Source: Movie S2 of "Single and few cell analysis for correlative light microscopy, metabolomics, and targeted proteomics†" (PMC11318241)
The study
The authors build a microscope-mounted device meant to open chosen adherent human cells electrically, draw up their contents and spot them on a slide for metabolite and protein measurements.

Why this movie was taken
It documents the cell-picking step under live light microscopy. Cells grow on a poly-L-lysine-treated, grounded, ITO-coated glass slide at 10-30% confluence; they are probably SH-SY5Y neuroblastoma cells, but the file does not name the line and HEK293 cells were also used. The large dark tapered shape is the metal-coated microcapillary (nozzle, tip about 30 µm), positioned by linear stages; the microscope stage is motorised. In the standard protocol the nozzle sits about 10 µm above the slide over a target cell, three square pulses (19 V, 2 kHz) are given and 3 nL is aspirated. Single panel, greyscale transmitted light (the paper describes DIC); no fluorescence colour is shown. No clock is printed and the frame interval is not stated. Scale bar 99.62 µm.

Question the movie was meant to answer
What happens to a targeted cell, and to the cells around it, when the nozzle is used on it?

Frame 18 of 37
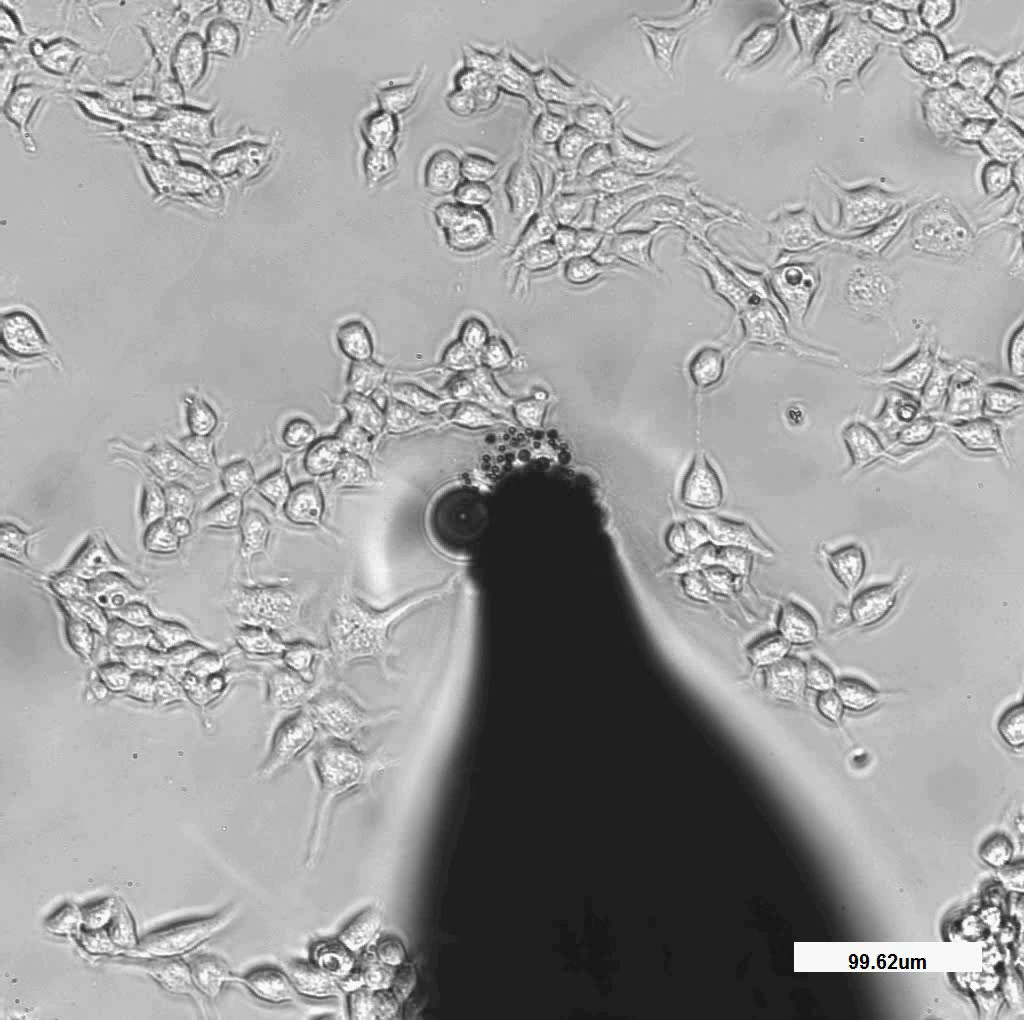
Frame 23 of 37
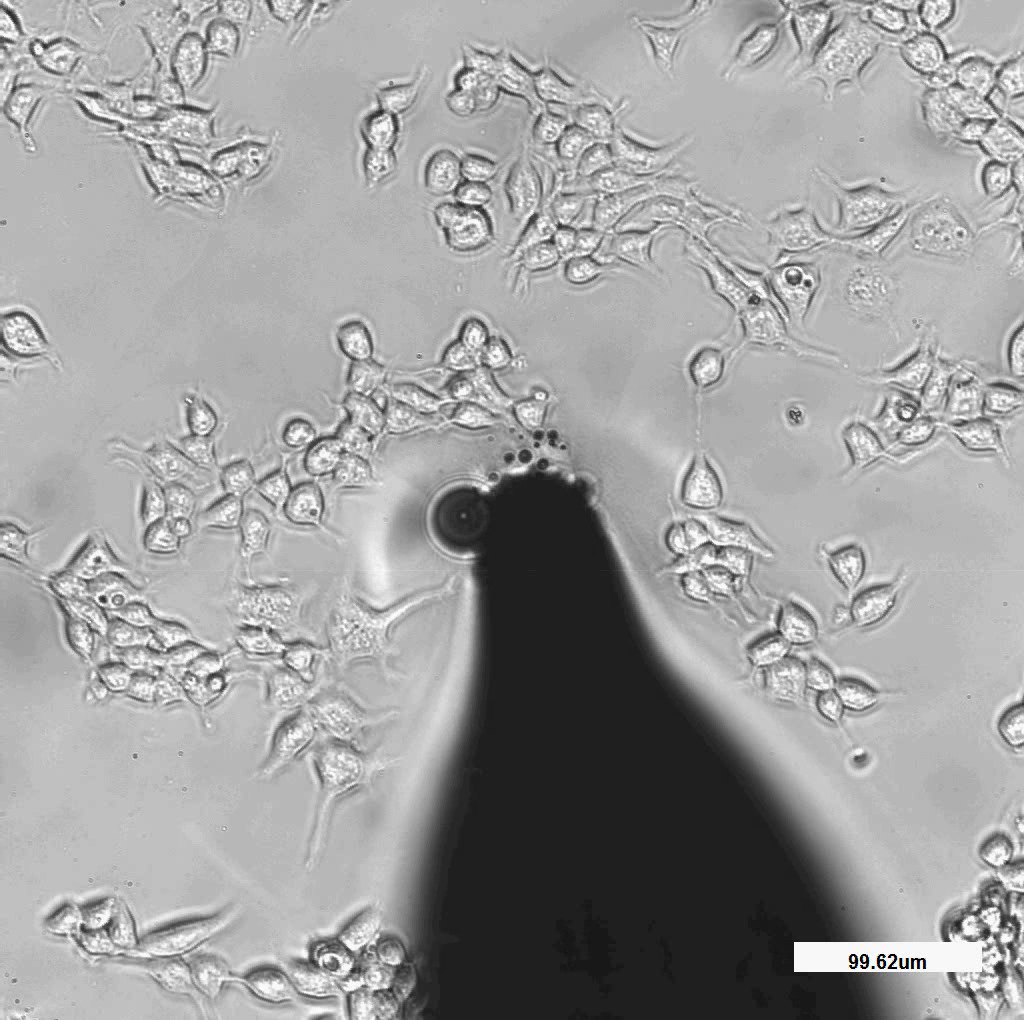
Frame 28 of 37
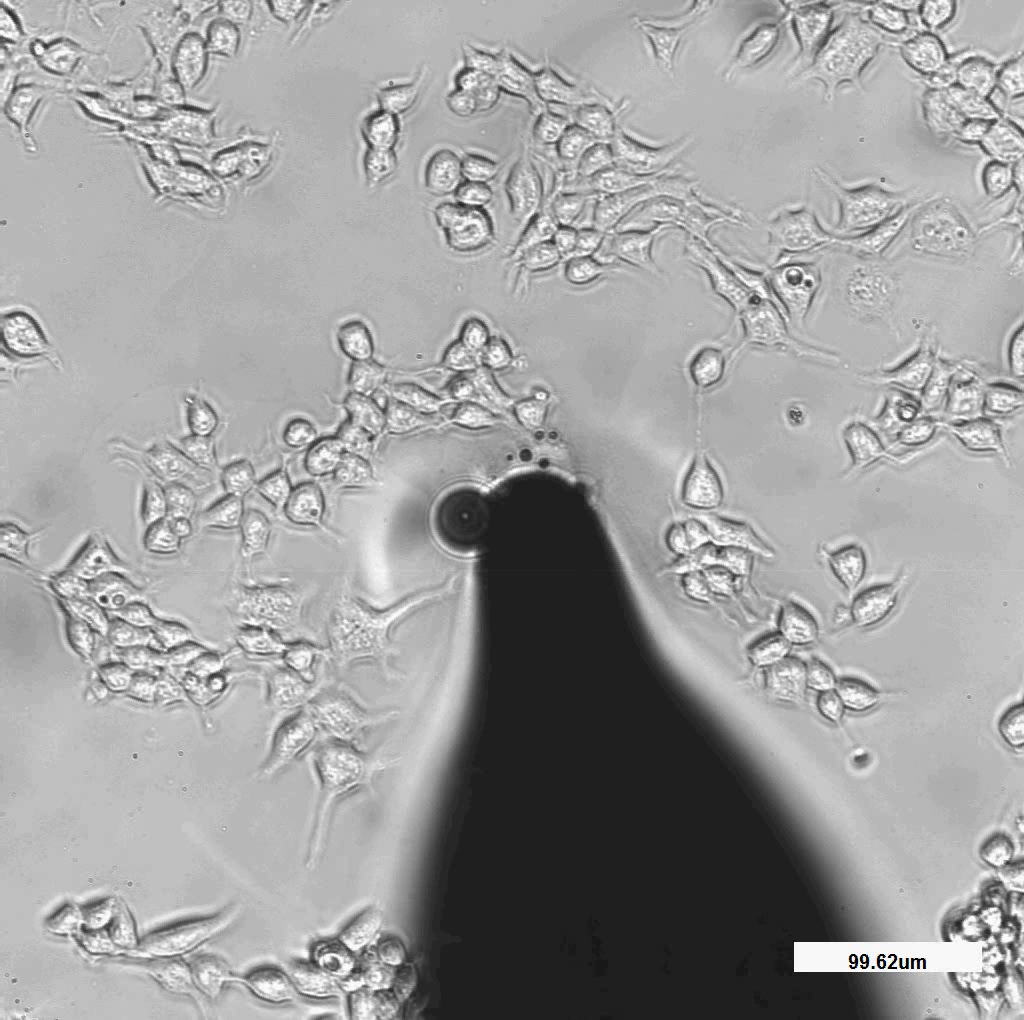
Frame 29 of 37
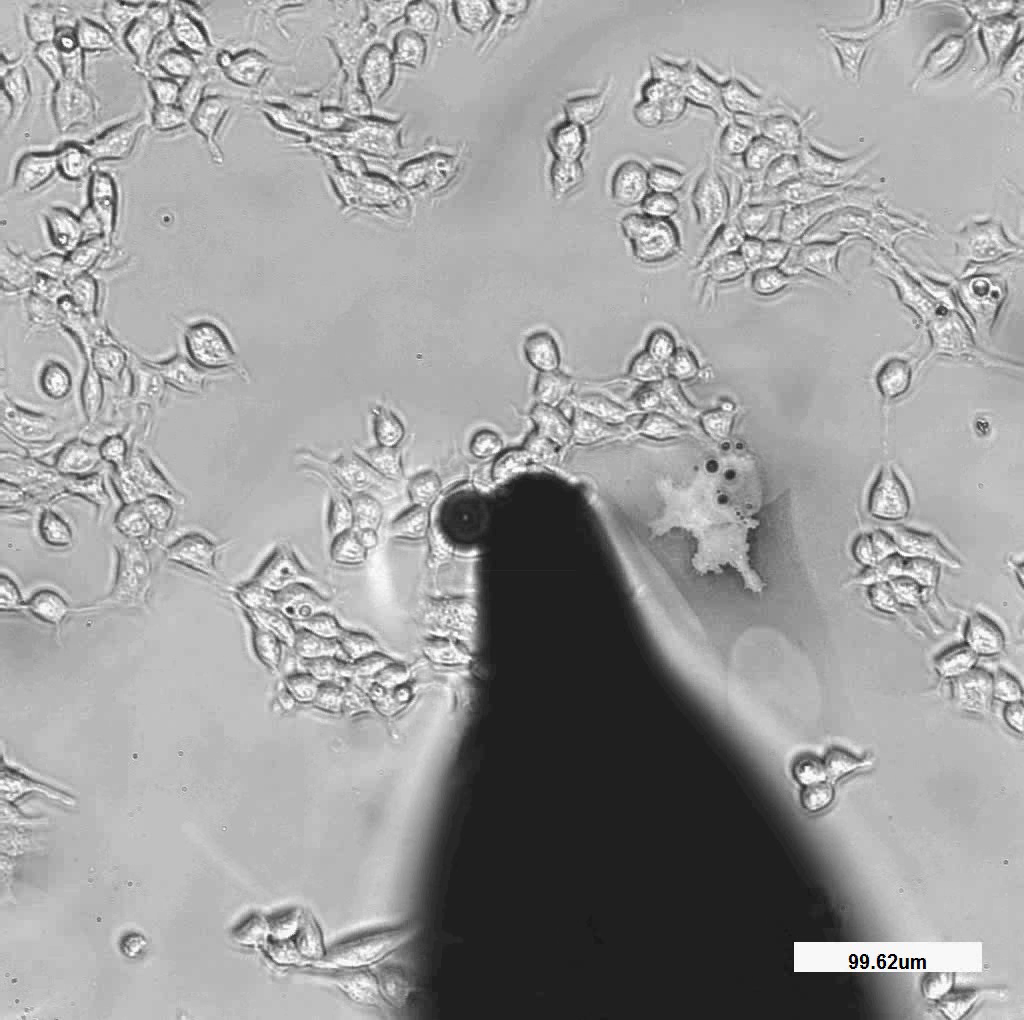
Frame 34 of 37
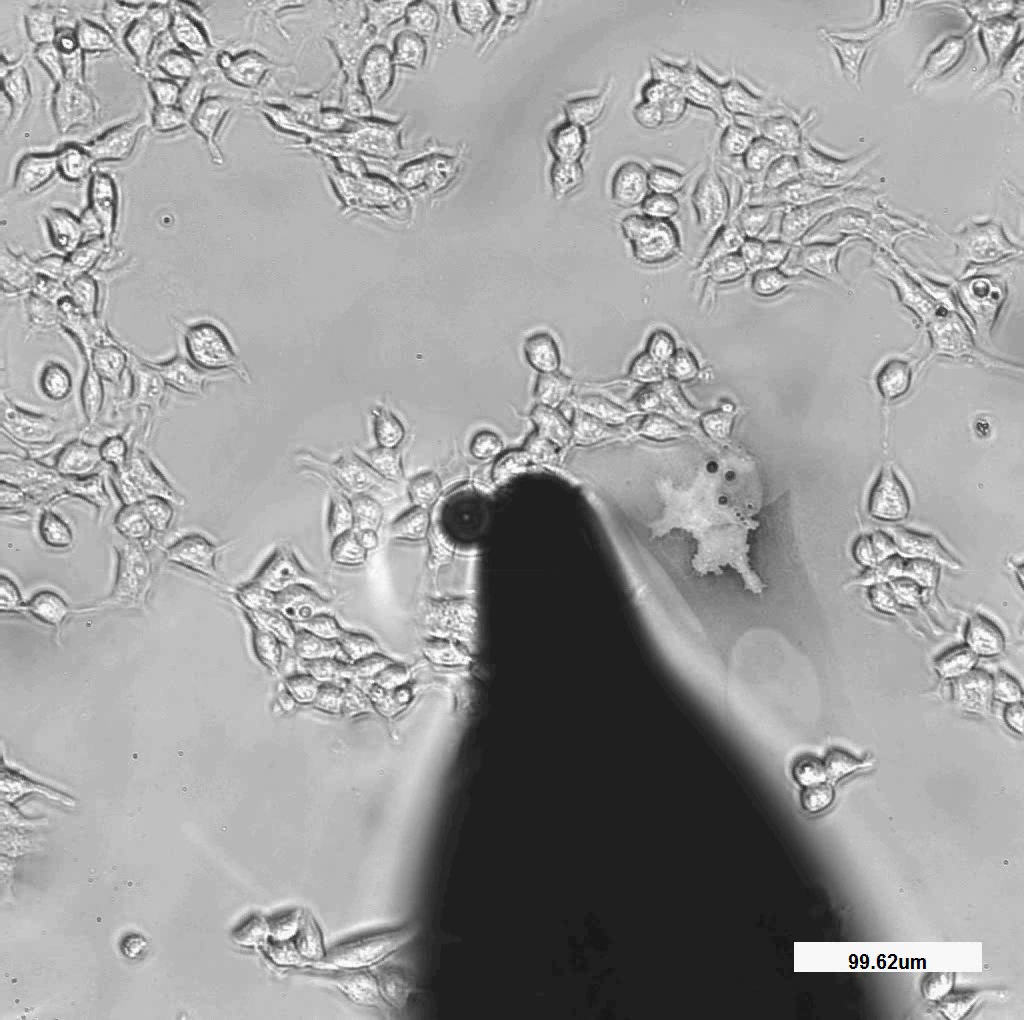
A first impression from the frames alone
The most strongly exposed cell apparently shielded the slide even though it was meant to be porated. Seen: the patch lies inside the darkest zone, yet stays about as pale as unaltered slide, perhaps slightly paler. Known: heavy poration lowers membrane resistance, so a fully opened cell should pass more current to the glass below. Inference: if the dark zone is reduced ITO, the basal face of the target stayed resistive for most of the charge transfer. Opening may have been mainly on the nozzle-facing side, or lysis may have followed the electrolysis through gas, shear or suction. This bears on whether the pulses alone open the cell.

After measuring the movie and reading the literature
A lysed cell leaves a pale slide imprint
After the electric pulses the slide around one targeted cell was darkened but a sharp cell-shaped patch was not; the cell may have kept current off the slide, but no test here shows that, or that its underside stayed unopened.

What cannot be tested comes first. This is one event in one movie; current, membranes and coating were not recorded, and the single test I could run for current being deflected round an insulator did not hold up.

The imprint itself is real. In registered frames before and after the pulses, a sharp patch of about 1570 µm² remains where the targeted HEK cell sat. Its southern lobe reads 181 grey levels and its tail 178, against 175-183 for nearby slide before the pulses, while slide just beside it fell from 177 to 108. Distant background did not change. The northern lobe is brighter, 191, but that place was already bright, so I do not accept that the patch is paler than slide. The shape follows the cell moderately well (IoU 0.63). The nozzle mostly hides it until frame 29.

Of six lysed targets pictured in the movie, main figures and supplement, three show a clear cell-shaped cut-out by eye and three are unclear. In SI-3 cell 2 it persists for 12 h. In the passages read the authors do not mention it, only bubbles from electrolysis.

ITO reduced in neutral physiological electrolyte darkens irreversibly, and adherent cells divert electrode current. Masking of the footprint by cell, remains or gas is therefore my preferred cause, about 60%. Against it, the deeper darkness at the patch edge fitted the true outline slightly better than displaced ones under a simple model but no better under a more flexible one. Residual texture and the suction step leave stripping of the coating at about 25%, and a bright cell ghost at about 10%.

The step to an unopened basal membrane goes beyond the data, about 10%. A porated membrane is leaky, not absent: the saline film over bare slide conducts about 15 S/cm² by estimate, probably well above a porated membrane (recalled, unchecked). Gas is another candidate insulator: bubbles crowd the site, and a smooth oval without a cell is also spared. At open sites the darkening is complete within one frame step, 17 to 18, so poration, gas, suction and darkening cannot be ordered.

What remains new is an unremarked imprint of a known kind. Pulses without suction, suction without pulses, and coating topography across the imprint would decide.

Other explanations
1. STRIPPING of darkened coating (or its surface layer) with the cell by suction: about 25%. For: suction is part of the protocol, texture remains in the patch, and the edge test did not favour masking. Against: the southern lobe and tail have pristine brightness, not more, thin tail reproduced, and in Fig. 1d the patch runs out of the dark disc without an obvious step (by eye). Not excluded.

2. GAS rather than cell as the insulator: about 20%, inside the 60% for masking. For: many bubbles in frame 18, some left at the footprint margin in frame 37; a smooth pale oval is spared where there was no cell (ratio 0.96, upper part 0.91, against 0.81-0.86 outside), though that this oval is a bubble's trace is a guess. The nozzle bubble, about 33 µm, holds gas worth 0.16-0.33 µC, against about 2.6 µC from a crude estimate for the pulses. Against: bubbles do not give a spiky cell outline. Bubbles on anodic ITO are not always inert.

3. REMNANT OPTICS, a bright ghost over darkened slide: about 10%. For: residual texture; the brighter northern lobe. Against: must cancel a 30-50% darkening to pristine level.

4. UNOPENED BASAL FACE, the first reader's reading: about 10%, a special case of masking; nothing measured favours it over a porated but still resistive cell.

5. Drift, focus, display artefact or other: about 5%; drift and display change were checked.

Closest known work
Nearest opened: PMC13421483 (passages): insulating membranes of adherent cells force current round and beneath them, the basis of impedance sensing. Same: an adherent cell shields the electrode. Differs: intact cells, AC, gold, no imprint.

PMC10895603 (opened, passages): ITO in neutral physiological electrolyte darkens irreversibly as In and Sn are reduced. Same: probable cause of the dark zone. Differs: slow cycling, no cells.

PMC7729901 (opened, passages): bubbles mask ITO anodes yet can enhance reactions at their rim; notes raised current near partly masking dielectric objects. Same: masking. Differs: gas, anode.

PMC11318241 (opened): the source; prints the imprint without comment.

PMC8588460 (not opened; abstract opening): uneven uptake at anodal and cathodal poles; no imprint.

Left as new: only the unremarked cell-shaped undarkened patch after lysis on ITO. No paper describing it came up in nine searches.

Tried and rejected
Edge-crowding test for an insulator: weakly positive with one smooth spot, lost with two; dropped as evidence. Patch paler than slide: only in the northern lobe, in a place already bright before; not accepted. Exact outline match: only IoU 0.63, mask limited. Drift, splice and display change: not the cause. Order of lysis and darkening: cannot be resolved. Charge budget: order of magnitude only. Measured conductance of a porated membrane: none usable found. Needed but impossible here: current record, pulse-only and suction-only controls, dye entry, coating topography.

